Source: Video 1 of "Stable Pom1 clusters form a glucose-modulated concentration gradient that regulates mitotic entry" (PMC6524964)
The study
The authors use live imaging and biochemistry in Schizosaccharomyces pombe, a rod-shaped yeast, to ask how Pom1 is organised at the cell cortex and how it acts in the pathway that links cell size to entry into mitosis.

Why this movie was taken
It is part of the basic description of Pom1 at the cortex. A living cell expresses Pom1 tagged at its endogenous locus with the fluorescent protein mNeonGreen (Pom1-mNG), shown in greyscale; brighter means more tagged Pom1. No other mutation or treatment is given for this cell. It is imaged by TIRF microscopy, which mainly excites fluorophores close to the coverslip. There is a single panel; a drawn white line appears to mark the cell outline. Frames are 200 ms exposures acquired continuously; the printed clock reads 0.0 s in the first frame and 4.0 s in the last usable one (playback may repeat frames). Scale bar 1 µm.

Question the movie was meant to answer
How is the Pom1-mNG signal distributed over the imaged cortex, and does it change over seconds, and if so how?

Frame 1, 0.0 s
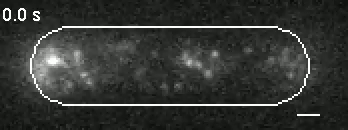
Pom1 is a DYRK-family kinase that binds the inner face of the fission yeast plasma membrane. Earlier work showed that microtubules deliver Tea1 and Tea4 to the cell ends, where Tea4 brings in the phosphatase Dis2. Dephosphorylated Pom1 binds membrane lipids, spreads, and autophosphorylates until it detaches, giving a gradient that is highest at the tips. Pom1 inhibits Cdr2, a kinase held in nodes around the cell middle. Cdr2 restrains Wee1, which in turn restrains Cdk1, so Pom1 delays mitosis. The movie asks whether cortical Pom1 is a smooth film or discrete assemblies, and whether these persist, move or exchange over seconds.

At this moment Pom1 is patchy along the cortex. One end carries an intense cluster in a diffuse haze, with separate puncta nearby; the haze could be unresolved or freely diffusing Pom1. The opposite end holds only weak spots, though tips curve away from the coverslip, so TIRF may under-report them. Pom1 also reaches the cell middle as a short group of distinct puncta, so the tip bias is not a simple smooth decline here. The cell is about 12 µm long, probably well into G2. Spot lifetimes and motion cannot be judged from one frame.

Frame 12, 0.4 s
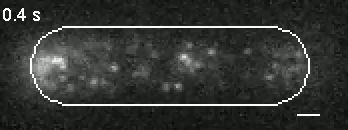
Pom1 at the cortex is turning over spot by spot within tenths of a second, while its overall pattern, tip-rich with a medial patch, stays put. Some assemblies hold their place: the brightest part of the medial group and a pair of puncta beside it persist, as if anchored. Others are brief. Two puncta near the Pom1-rich end vanish within about 0.1 s, another appears there for a single time point, and a third appears, is lost at 0.3 s, then is seen again in almost the same place. The medial group loses its outlying punctum. The intense tip cluster gains a small neighbour, breaks up by 0.2 s and then re-forms as a dimmer bar, so it too is reorganising without being lost.

Rapid loss and arrival probably mix membrane binding and detachment with diffusion too fast to follow as discrete spots. Bleaching could explain losses, but not new puncta. The persistent medial spots might sit at Cdr2 nodes, but nodes are not labelled, and in earlier two-colour TIRF Pom1 behaved alike at nodes and just beside them, as if clusters met nodes by chance [PMC6555594]. The clock steps are shorter than the stated 200 ms exposure, so absolute lifetimes are uncertain.

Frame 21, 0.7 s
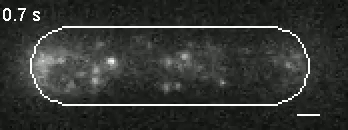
Pom1 keeps exchanging at the cortex while a few sites hold on to it. The pair of puncta beside the medial group and the main medial spot are still in place after 0.3 s, although one of the pair dims at 0.5 s before recovering, so a cluster can lose and regain Pom1 without leaving its site.

Two puncta join the middle at 0.6 s, one beside the main medial spot and one farther toward the Pom1-poor end, and both are still there at 0.7 s. Neither has a visible track from a tip, so Pom1 probably bound there from the cytosol, though rapid diffusion along the membrane could also bring it. Another assembly between the Pom1-rich tip and the middle brightens out of a diffuse patch at 0.5 s and is gone by 0.6 s.

Nearer that tip, one punctum blurs at 0.6 s, then is strongest at 0.7 s about 0.3 to 0.4 µm from where it began, through either movement or replacement. The intense tip cluster weakens at 0.7 s while its haze persists.

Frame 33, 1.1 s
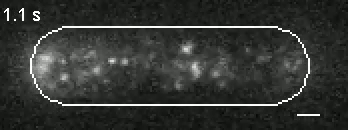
Pom1 assemblies in the cell middle are dissolving and re-forming while the regional pattern holds. The main medial spot, which I had called stable, is nearly lost at 0.8 s. A spot close by brightens from 0.9 s and ends about 0.3 µm from the original position, so either the assembly moved while fluctuating or a new one replaced it. Beside it, Pom1 is diffuse at 0.9 s, then concentrates into a strong, elongated cluster by 1.0 s that persists at 1.1 s. This probably reflects local clustering of membrane-bound Pom1 plus binding from the cytosol.

Other sites last longer. One of the neighbouring pair fades out, but its partner survives, as does the dimmer punctum toward the Pom1-poor end. The brightest punctum in the Pom1-rich half is absent at 0.9 s and back in the same place at 1.0 s, as expected if a fixed site rebinds Pom1, though fluorophore blinking or a change in depth could also contribute. The Pom1-rich tip stays enriched throughout.

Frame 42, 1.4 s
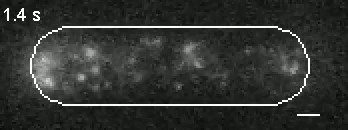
Pom1 is reshuffling between concentrated and spread-out states in the cell middle, and site by site rather than in unison. The elongated medial cluster resolves by 1.2 s into a compact spot near its upper lobe, which is strongest at 1.3 s. By 1.4 s both this spot and its upper neighbour are dim and blurred, with faint Pom1 between them. The clusters are probably shedding Pom1 that diffuses along the membrane before detaching, although motion during the exposure would also smear them. A neighbour toward the Pom1-poor end strengthens at 1.2 s, then disperses. The punctum nearer the cell's side persists throughout while varying in intensity.

The Pom1-poor tip gains a clear cluster by 1.3 s that remains at 1.4 s, so this end also accumulates Pom1, perhaps through local Tea4. Simultaneous gains and losses argue against bleaching or focus drift alone. In the Pom1-rich half, one punctum persists as new ones form around it and the bright pair disappears.

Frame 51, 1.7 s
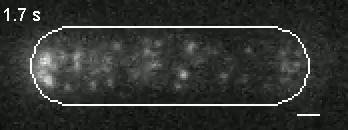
Pom1 in the cell middle re-concentrates, then shifts to a different site. The blurred lower medial spot becomes compact and bright at 1.5 s, so the dispersal I described was not necessarily a step toward detachment. By 1.6 s it is almost gone, and a new assembly has appeared about 0.7 µm away, closer to the Pom1-rich end; it tightens by 1.7 s. That distance in one step is probably too far for an intact cluster to travel, so local disassembly plus fresh recruitment from the cytosol or fast-diffusing membrane Pom1 is more likely.

The upper medial spot and the punctum nearer the cell's side persist with varying intensity. Toward the Pom1-poor end, another site brightens at 1.5 s, then fades nearly in place, like a site loading and releasing Pom1.

The Pom1-poor tip's cluster disperses into haze, so its gain was transient. In the Pom1-rich half, the discrete puncta are lost by 1.6 s and others form, while that tip keeps its two main clusters.

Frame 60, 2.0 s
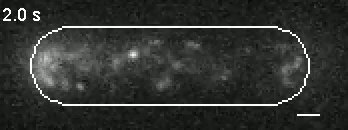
Pom1 gains a strong new assembly in the Pom1-rich half, about 4.5 µm from that tip, while clusters elsewhere come apart. This punctum is absent at 1.7 s, already bright at 1.8 s, strongest at 1.9 s and still compact at 2.0 s, only about 0.2 µm from where it appeared. Such abrupt onset with so little movement suggests that many Pom1 molecules bound together, perhaps as a cluster preformed in the cytosol; rapid gathering of diffuse membrane Pom1 between time points remains possible.

The strong medial spot lasts through 1.8 s and is lost by 1.9 s. Its small neighbour, the punctum nearer the cell's side, brightens at 1.8 s and is gone at 2.0 s. Pom1 had occupied that site at every time point since 0.0 s, shifting by less than 0.1 µm, so it was held there for at least 1.9 s while most clusters came and went. A dim punctum in the Pom1-poor half, also present in place from the start at nearly every time point, is lost too. A broader, fainter patch forms near the lost medial pair and could hold Pom1 shed from them or newly bound Pom1.

At the Pom1-rich tip, the two main clusters dissolve into a shared haze from 1.9 s, so they too are transient. The Pom1-poor tip meanwhile re-concentrates Pom1 into a curved band, so its earlier dispersal was reversible.

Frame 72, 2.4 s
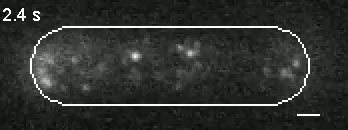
Pom1 in the Pom1-rich half is held in one lasting assembly while shorter-lived ones come and go around it. The bright punctum about 4.5 µm from the tip survives to 2.4 s, about 0.6 s after it appeared, with little displacement. It dims at 2.2 s and recovers by 2.3 s, so it probably loses and regains molecules, although axial motion in the TIRF field could also contribute. A neighbour about 0.6 µm away lasts only from 2.2 to 2.3 s.

In the cell middle, one punctum grows until 2.2 s, shifts roughly 0.25 µm toward the Pom1-poor end by 2.3 s, and is gone at 2.4 s. Slow movement of a bound cluster fits this best. The patch nearer the cell's side vanishes, then briefly reappears at nearly the same site, and a multi-lobed cluster forms farther across the middle at 2.4 s. Toward the Pom1-poor end, the site that brightened at 1.5 s has kept some Pom1 at most time points since; it brightens again at 2.2 s in the same place and is empty at 2.4 s, as if it repeatedly loads and releases Pom1.

At the Pom1-poor tip, the curved band resolves into discrete puncta. The Pom1-rich tip alternates between haze and a compact cluster.

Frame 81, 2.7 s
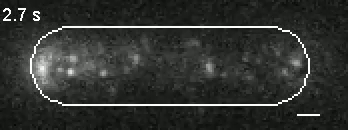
Pom1 in the Pom1-rich half spreads out, then condenses. The tip's clusters merge into a crescent of haze at 2.5 s, which reaches about 2 µm from the tip by 2.6 s. By 2.7 s this end has a compact, intense cluster and several sharp puncta. Two of these puncta sharpen where blurred patches stood at 2.6 s, one at a site already occupied at 2.4 s, so membrane-bound Pom1 probably clusters locally there. Another, nearer the middle, has no clear precursor and may have bound from the cytosol. Less motion during the exposure could also sharpen spots.

The long-lived assembly about 4.5 µm from the tip dims but stays in place, now about 0.9 s old. In the middle, a new punctum lasts from 2.5 to 2.6 s. Toward the Pom1-poor end, Pom1 returns at 2.5 s to within 0.1 µm of the site that was empty at 2.4 s, so either the site rebinds Pom1 or a dimmed cluster recovered there. By 2.7 s the new punctum and the upper medial cluster are lost and the returning one has faded, while a single assembly stands at least 0.7 µm away, probably fresh recruitment.

The Pom1-poor tip keeps both puncta in place through a brief blur, suggesting anchored sites.

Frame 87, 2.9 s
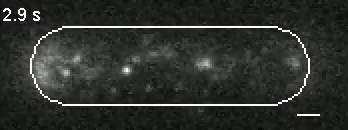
Pom1 in the Pom1-rich half builds up at one cortical site while its tip cluster comes apart. The intense tip cluster has dispersed into haze by 2.8 s. Over the same step, a site about 4 µm from that tip, barely occupied at 2.7 s, fills with Pom1, and by 2.9 s it holds the sharpest punctum in the cell. It stays in place as it brightens, so it is probably loading from the cytosol or diffuse membrane Pom1. No track links it to the tip. The long-lived assembly about 0.6 µm away dims but is still there, now about 1.1 s old.

A punctum near the Pom1-rich tip shifts about 0.2 µm tipward, perhaps merging with a neighbour; another nearer the middle lasts through 2.8 s, then is lost. The medial assembly sheds or draws in a diffuse tail at 2.8 s, then becomes broader and double-lobed, about 0.25 µm closer to the Pom1-rich end.

At the Pom1-poor tip, one punctum dims and the other disappears, weakening my suggestion that both sites were anchored.

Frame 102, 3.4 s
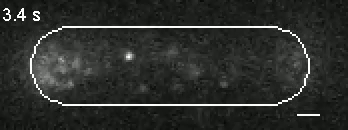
Pom1 empties from one group of cortical sites and then loads the same neighbourhood again. The sharp punctum about 4 µm from the Pom1-rich tip is gone by 3.0 s, and so is the long-lived assembly beside it, which ends after about 1.1 s. The total Pom1 signal there falls by about 40% from 2.8 to 3.0 s while the adjacent tip hardly changes, so Pom1 really leaves this stretch of cortex rather than the whole cell dimming. A short-lived assembly appears nearby at 3.0 s, then only haze and weak spots remain. At 3.4 s a very bright punctum appears about 0.25 µm from one of the weak spots seen at 3.3 s. Fresh binding or rapid local clustering is likelier than transport from the tip, since no track leads there.

In the middle, one lobe of the double-lobed cluster holds its position until 3.3 s, then is lost. About 0.7 µm toward the Pom1-poor end, Pom1 reappears at the site it held at 2.5 s. That assembly dims, and at 3.3 s a second spot stands beside it, nearer the cell's side, where Pom1 remains at 3.4 s; splitting or replacement fits better than steady creep.

Near the Pom1-rich tip, one punctum persists to 3.3 s, and its neighbour fades at 3.1 s but returns at 3.2 s almost in place, fitting repeated use of a site. Both then break into fainter patches. The Pom1-poor tip re-concentrates Pom1, then returns to haze.

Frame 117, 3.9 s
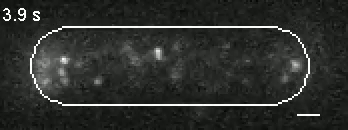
Pom1 in the Pom1-rich half disperses and re-clusters, while both tips hold some assemblies in place. The bright punctum seen at 3.4 s lasts to 3.5 s, and by 3.6 s only haze covers that area. Three sharp puncta stand there at 3.7 s. One lies about 0.3 µm from the lost site, so it could be the same cluster, shifted and briefly blurred, but new assembly from diffuse membrane Pom1 or from the cytosol seems likelier for the group.

Their fates differ. One is lost by 3.8 s and another breaks into faint patches at 3.9 s. The third moves about 0.4 µm toward the cell's side over two steps, blurring and then sharpening, probably as a bound cluster diffusing.

Near the Pom1-rich tip, two assemblies keep their positions from 3.7 to 3.9 s while varying in brightness. At the Pom1-poor tip, one site stays occupied from 3.5 s despite a blur at 3.8 s, which restores some support for anchoring there, whereas its inner neighbour is lost after 3.7 s.

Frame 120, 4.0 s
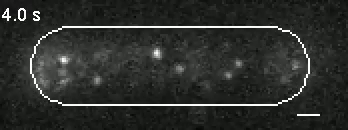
Pom1 loads onto cortex in the Pom1-poor half that looked almost bare one step earlier. Two compact puncta, about 0.7 µm apart, appear roughly 2.5 to 3 µm from that tip's cluster, where only faint signal stood at 3.9 s. One lies about 0.2 µm from the site that held Pom1 repeatedly up to 3.3 s, and a weak spot was there at 3.8 s, so it may be a reloaded site; the other has no clear precursor. A cluster could hardly have crossed from the tip in one step, so these probably bound from the cytosol or condensed from dim, fast-diffusing membrane Pom1. In the middle, a diffuse patch gives way to a sharp punctum about 0.2 to 0.3 µm away, which fits local clustering.

The bright punctum just off the middle now holds its place, as do two puncta in the Pom1-rich half, while neighbouring Pom1 fades. At the Pom1-poor tip both sites dim in place, consistent with partial release.

Over 4 s, then, cortical Pom1 is a changing population of clusters plus haze. Enrichment at the Pom1-rich end outlasts most individual clusters, so continual exchange probably maintains it, but it weakens: Pom1 signal there falls by about a third, against about a fifth at the other tip. Uniform bleaching alone would not change that ratio. Whether the medial clusters meet Cdr2 cannot be told here.

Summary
Pom1 binds the inner face of the plasma membrane. In earlier work, Tea4 with its phosphatase promoted binding at cell ends, autophosphorylation promoted release, and Pom1 inhibited Cdr2 to delay mitosis. In this cell, Pom1 forms mostly short-lived clusters amid diffuse haze. At 0.0 s it is concentrated at one tip, with a patch in the middle and weak spots at the other tip. Medial clusters dissolve and re-form from 0.8 to 1.7 s, sometimes about 0.7 µm away. Yet one small punctum beside them stays within 0.1 µm from 0.0 to 1.9 s. An assembly appearing about 4.5 µm from the Pom1-rich tip at 1.8 s lasts about 1.1 s; it and a brighter neighbour are gone by 3.0 s, when that stretch of cortex loses about 40% of its Pom1. At 4.0 s two puncta occupy almost bare cortex in the Pom1-poor half. The Pom1-rich tip alternates between clusters and haze and loses about a third of its signal over the movie, the other tip about a fifth, so bleaching may contribute but does not readily explain the difference. Continual binding, clustering and release probably maintain the regional bias, although these steps were not separated here. The same study's extract movie shows Pom1-mNG clusters coming and going on an artificial bilayer, so a cell tip is not required for that.

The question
Pom1 is distributed as discrete clusters of unequal brightness over diffuse signal, denser at one tip but also present along the sides and middle. It changes within tenths of a second: clusters appear, dim, disperse and sometimes shift by a few tenths of a micrometre. Away from the tips, about three quarters of the clear puncta have a punctum within 0.25 µm one step (0.1 s) later, about 40% after 0.5 s and about 20% after 1 s, near the 10 to 15% expected by chance; a few last 1 to 2 s. The clearest evidence is the medial group at 0.0 versus 1.1 s, the punctum gained between 1.7 and 1.8 s and lost by 3.0 s, and the new pair at 4.0 s. How this happens is only partly shown: binding, diffusion, blinking and axial motion remain mixed. Exposure and clock also disagree; if the 41 distinct images are 200 ms exposures, all these times double. Earlier TIRF at 100 ms intervals likewise saw Pom1 clusters dim, recover, split and merge, some tracked for over 8 s [PMC6555594].

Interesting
1. Clusters appear in the middle without visible tracks from the tips (0.6, 1.8, 4.0 s). Pom1 may bind there directly from the cytosol, or dim clusters may brighten. Single Pom1 molecules detach before travelling from pole to middle, and clusters that exchange molecules were proposed to carry the gradient, meeting Cdr2 nodes by chance [PMC6555594]. The absence of tracks is fairly secure; the route is a guess. Two-colour TIRF with Cdr2, and photoactivation of tip Pom1, could test it.

2. Some sites lose and regain Pom1 (0.8–1.0, 2.3–2.5, 3.0–3.2 s). After a clear punctum dropped out of detection, one returned to that spot a step later in 5 of 42 cases, against about 1% for equally empty positions nearby. Returns therefore exceed chance in this cell, but blinking, or a cluster that dimmed without leaving, would do the same, so lasting binding sites remain a low-confidence idea. Repeat with another fluorophore and test *tea4Δ* cells.

3. The two tips differ in Pom1 throughout, although both form clusters, and the ratio falls from about 2.2 to 1.8. The difference could reflect old and new ends or unequal Tea4, but also tilt in the TIRF field; its fall could be real loss, unequal bleaching and exchange, or drift. Confidence is high for the difference here, low for its cause. Image many cells with Tea4 and a growth or birth-scar marker, checking with confocal microscopy.

